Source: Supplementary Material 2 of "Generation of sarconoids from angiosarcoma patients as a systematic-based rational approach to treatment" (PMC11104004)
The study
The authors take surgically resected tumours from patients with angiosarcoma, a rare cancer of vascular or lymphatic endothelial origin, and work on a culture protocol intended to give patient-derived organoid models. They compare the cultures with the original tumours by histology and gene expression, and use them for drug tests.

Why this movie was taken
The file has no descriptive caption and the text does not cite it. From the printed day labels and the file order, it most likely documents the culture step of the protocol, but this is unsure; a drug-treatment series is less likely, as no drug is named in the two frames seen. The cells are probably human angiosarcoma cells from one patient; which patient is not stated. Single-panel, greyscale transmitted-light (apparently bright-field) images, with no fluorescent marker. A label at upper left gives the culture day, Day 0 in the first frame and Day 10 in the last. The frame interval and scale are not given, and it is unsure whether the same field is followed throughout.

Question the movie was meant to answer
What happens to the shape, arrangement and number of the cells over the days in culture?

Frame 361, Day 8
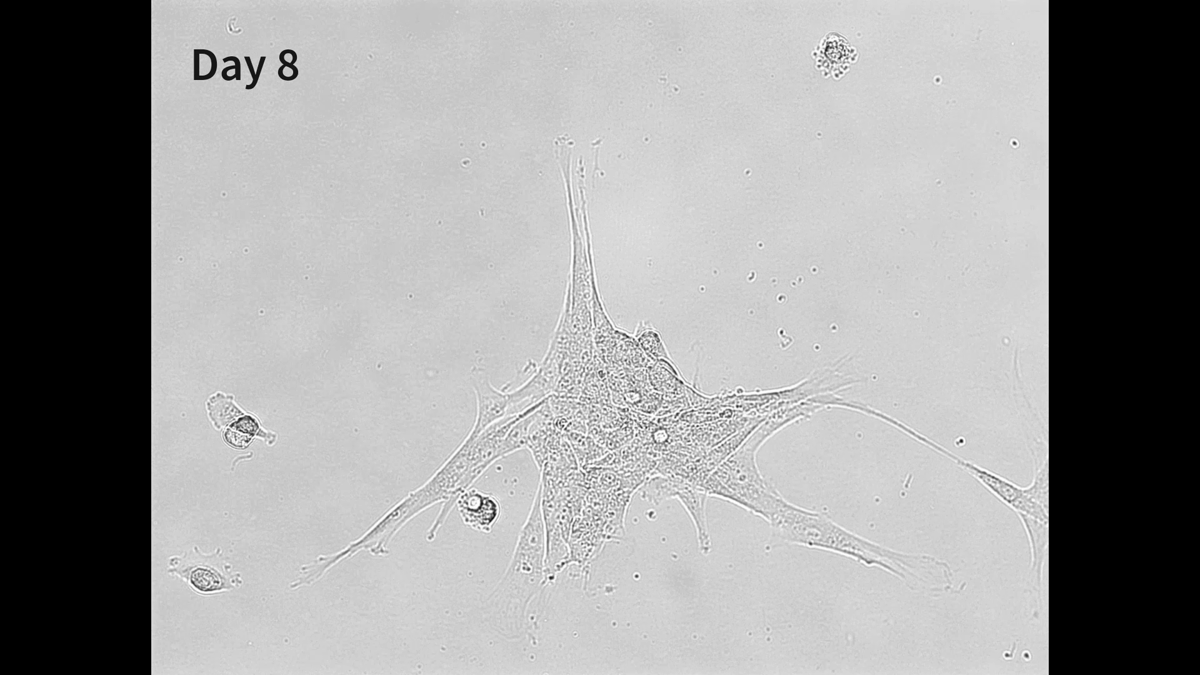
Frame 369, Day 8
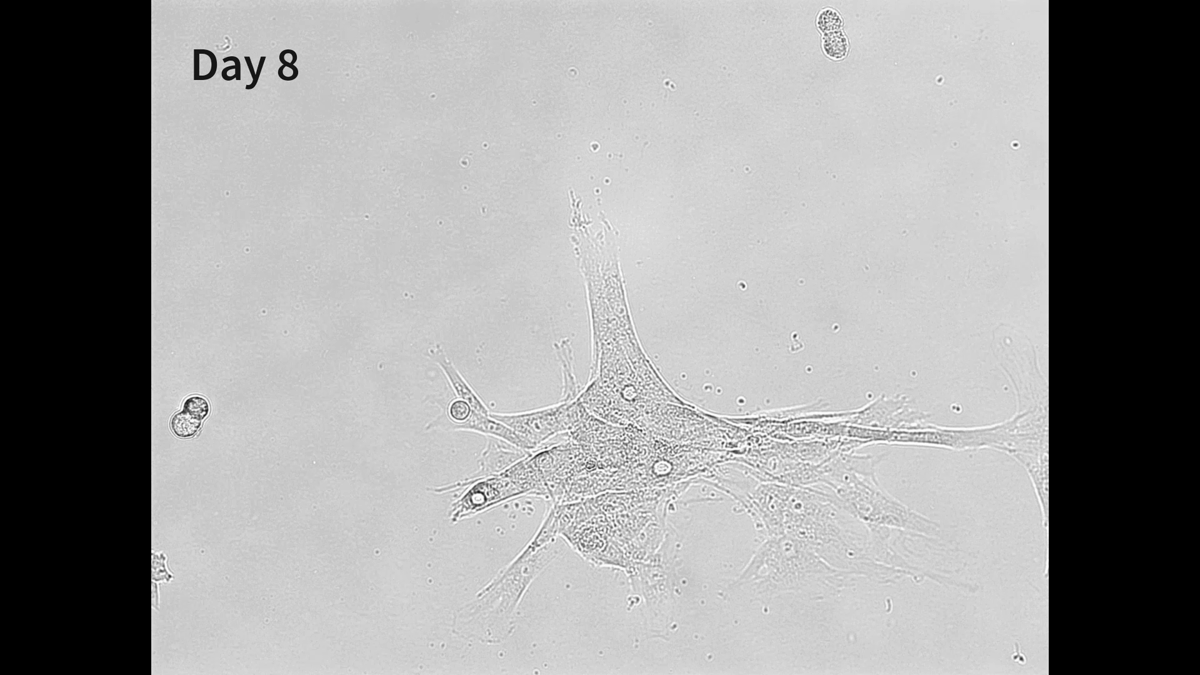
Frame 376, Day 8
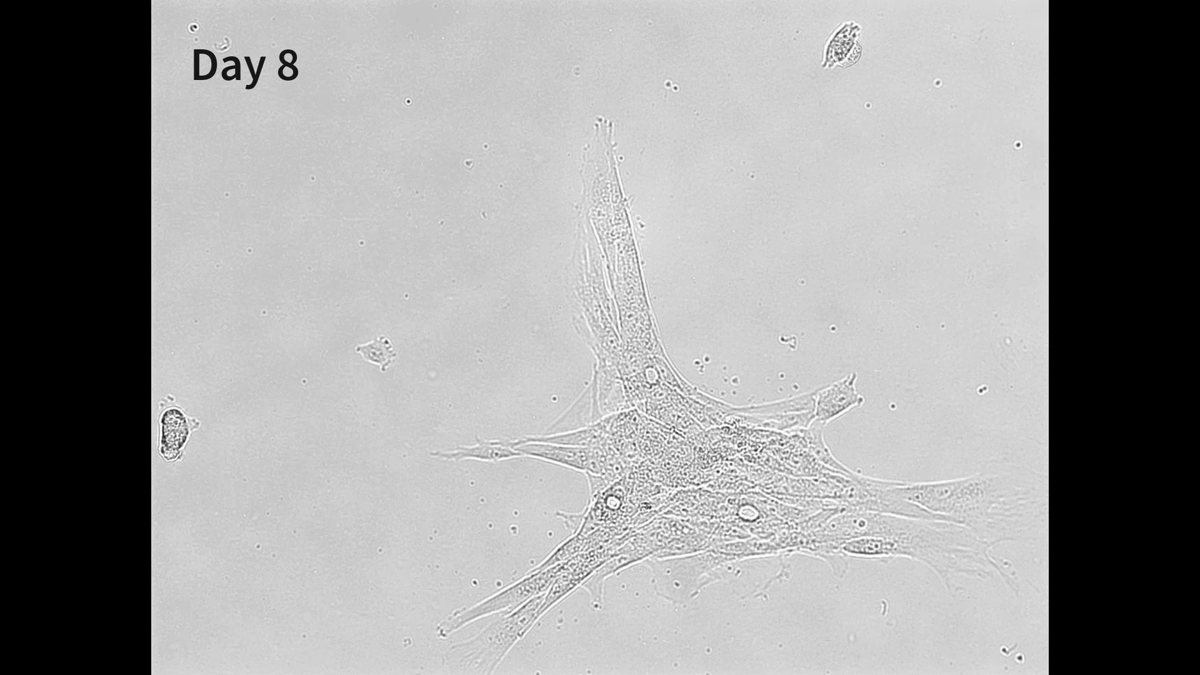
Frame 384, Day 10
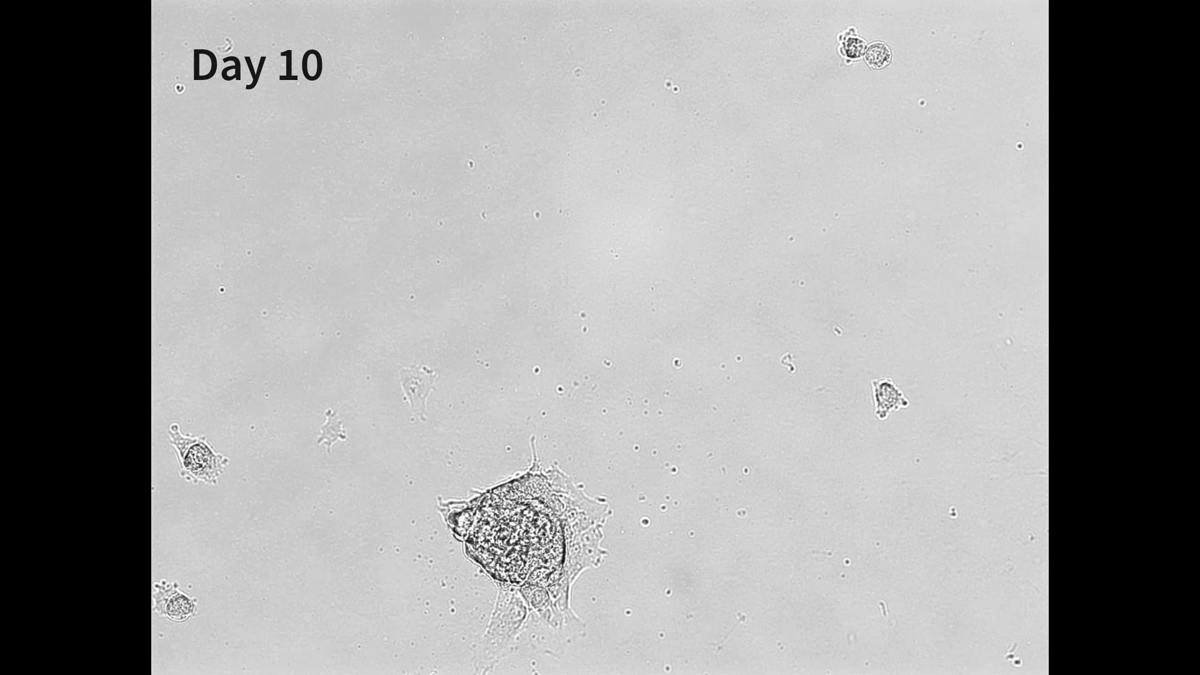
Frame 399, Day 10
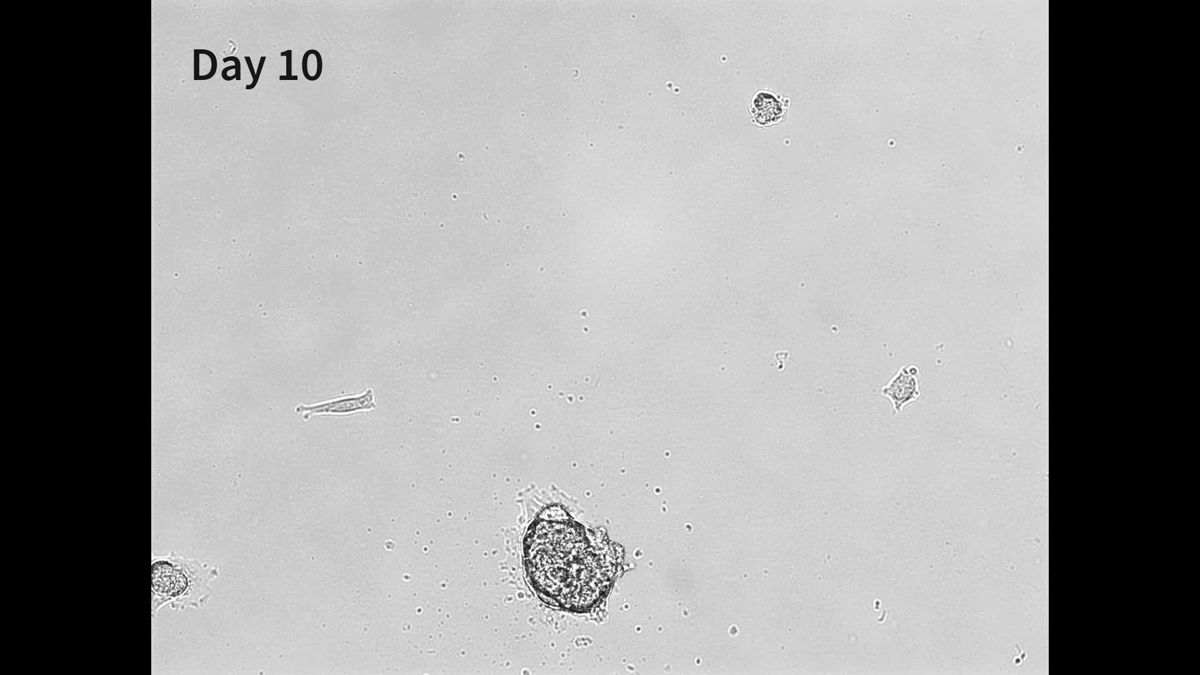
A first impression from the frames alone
A spread, many-armed mass collapses into one compact body within a single recorded step. Frames show: in one image the cells form a broad flat star with long arms; in the next all arms are gone and a dense, sharp-edged body covers less than a third of the area, with only a thin skirt still attached. The previous eight days consisted of gradual or reversible remodelling. Known: cohesive cell layers can retract abruptly from a substrate (active dewetting) when contractility and cell-cell adhesion exceed substrate traction. Inference: the culture crossed such a threshold, so organoid formation here would be a mechanical transition rather than growth. The step coincides with the label change to Day 10, so a medium change, cooling or failing surface coating could have triggered it.

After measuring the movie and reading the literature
Star-shaped tumour cell sheet balls up abruptly
In the one event filmed, a flat star of patient tumour cells pulled into a compact ball beside its one remaining anchor between two consecutive pictures, probably about five hours apart, and the cause was not tested.

First, the limits. This is one event in one mass, one field and one movie. Force, contractility, cadherin, fast timing and feeding times cannot be tested here, so the cause is inferred.

Over eight days scattered elongated cells gathered into a branching mass. In the last Day 8 picture it was a flat star; in the next, labelled Day 10, it was a compact dark body. The file has about 60 distinct pictures, each held for seven or eight frames, and these two are consecutive. Area fell from 115k to 34.5k pixels. Among 59 steps this is the largest fall at both thresholds tried; earlier apparent falls of about half in the largest object look like changes in linking or segmentation. The observation is confirmed.

The mass had already shrunk from 140k to 102k pixels and re-spread to 115k, so this was not its first contraction. If pictures are evenly spaced, a step is about five hours. A slow peel would look the same as a snap.

The body lay about 200 pixels from the star's centre, on the base of the lower-left arm, with a thin skirt still attached. This fits the other arms letting go and the mass recoiling to one anchor.

Settled specks stayed in place as usual (0.39; usual 0.21-0.52) and brightness was unchanged, which argues against plate movement or vigorous washing. Gentle feeding or cooling is not excluded, because the test was never checked on a known medium change. Isolated cells give mixed evidence: 2 of 6 were flat just after the step, 3 compact with an attached fringe, and 1 a mostly round doublet. Adhesion was probably weak across the field, though not absent. Specks rose from 67 to 94-127, so some shedding is possible. The body later moved and showed a skirt again, which suggests living cells, but viability was not measured.

Contraction-driven peeling from a weakly adhesive surface is the best account, at about 70%. A sharp threshold is unproven. 'Rather than growth' is too strong, since covered area had tripled at its peak and was still double the start just before collapse.

The paper shows the endpoint: Fig. 1a puts sarconoids in uncoated flasks. Its text does not describe the collapse, and Fig. S1a could not be displayed. Smooth muscle sheets contract, tear off and round up in the same way, with blebbistatin tests, and stem cells on chitosan do something similar. What is left is one untested example in an angiosarcoma culture.

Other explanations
1. Gentle medium change or brief cooling as trigger (about 15%). Seen against vigorous washing or plate movement: speck persistence 0.39, offset 0,-1 px, corner brightness 211.0 before and after. The speck test has no known handling event as a positive control, so it cannot exclude gentle handling. It dips to 0.12-0.24 at 294->316, around Day 6/8, without collapse, but this may be compression or focus.
2. General loss of adhesion as sole cause (about 8%). For: 4 of 6 isolated objects at 384 are compact, and uncoated flasks are used. Against: 2 of 6 are flat at 384, about 3 of 6 are flat or elongated at 391, and the mass keeps an attached skirt. Weak adhesion is likely a background condition for the best account too.
3. Death and loss of cells (about 4%). For: more specks afterwards. Against: the body changes shape, moves and shows a skirt again; viability was not measured.
4. Splice or a long hidden gap (about 3%). Against: same specks and field. A longer real interval is not fully excluded, as no clock is printed.

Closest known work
Nearest, opened passages: PMC10008632: smooth muscle cells on flat surfaces contract, form an attached aggregate, tear off in part and round up; modelled as active dewetting, and blebbistatin delays or prevents it. Same: flat cells, attached mass, partial tear-off, compact body. Differs: confluent sheets that open holes, fine timing, drug tests. Left as new: one angiosarcoma-derived example, off-centre beside one anchor, after an earlier partial contraction and re-spreading; not the mechanism.
PMC4046657 (opened passages): mesenchymal stem cells spread on chitosan, then retract to form spheroids after about 16 h. Differs: cell type, surface, timing.
PMC11908352 (opened by keyword, dewetting/retract not found): epithelial wetting.
PMC13611867 (opened by keyword, no match): canine haemangiosarcoma 2.5D organoids; rest not read.
PMC12442610, PMC11378474 (abstract openings only).

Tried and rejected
The claim that lone cells stay spread while the mass collapses was narrowed after counting: 2 of 6 flat. The claim that covered area tripled before collapse was narrowed: true at the peak (271), about double by 376. The comparison with earlier steps was widened from 309-376 to all 59 steps. Phase correlation on one corner failed (correlations 0.04-0.3) and speck matching replaced it. Low-threshold outlines merged debris with the body, so tighter ones were used. The first movie load ran out of memory; the last search was refused.

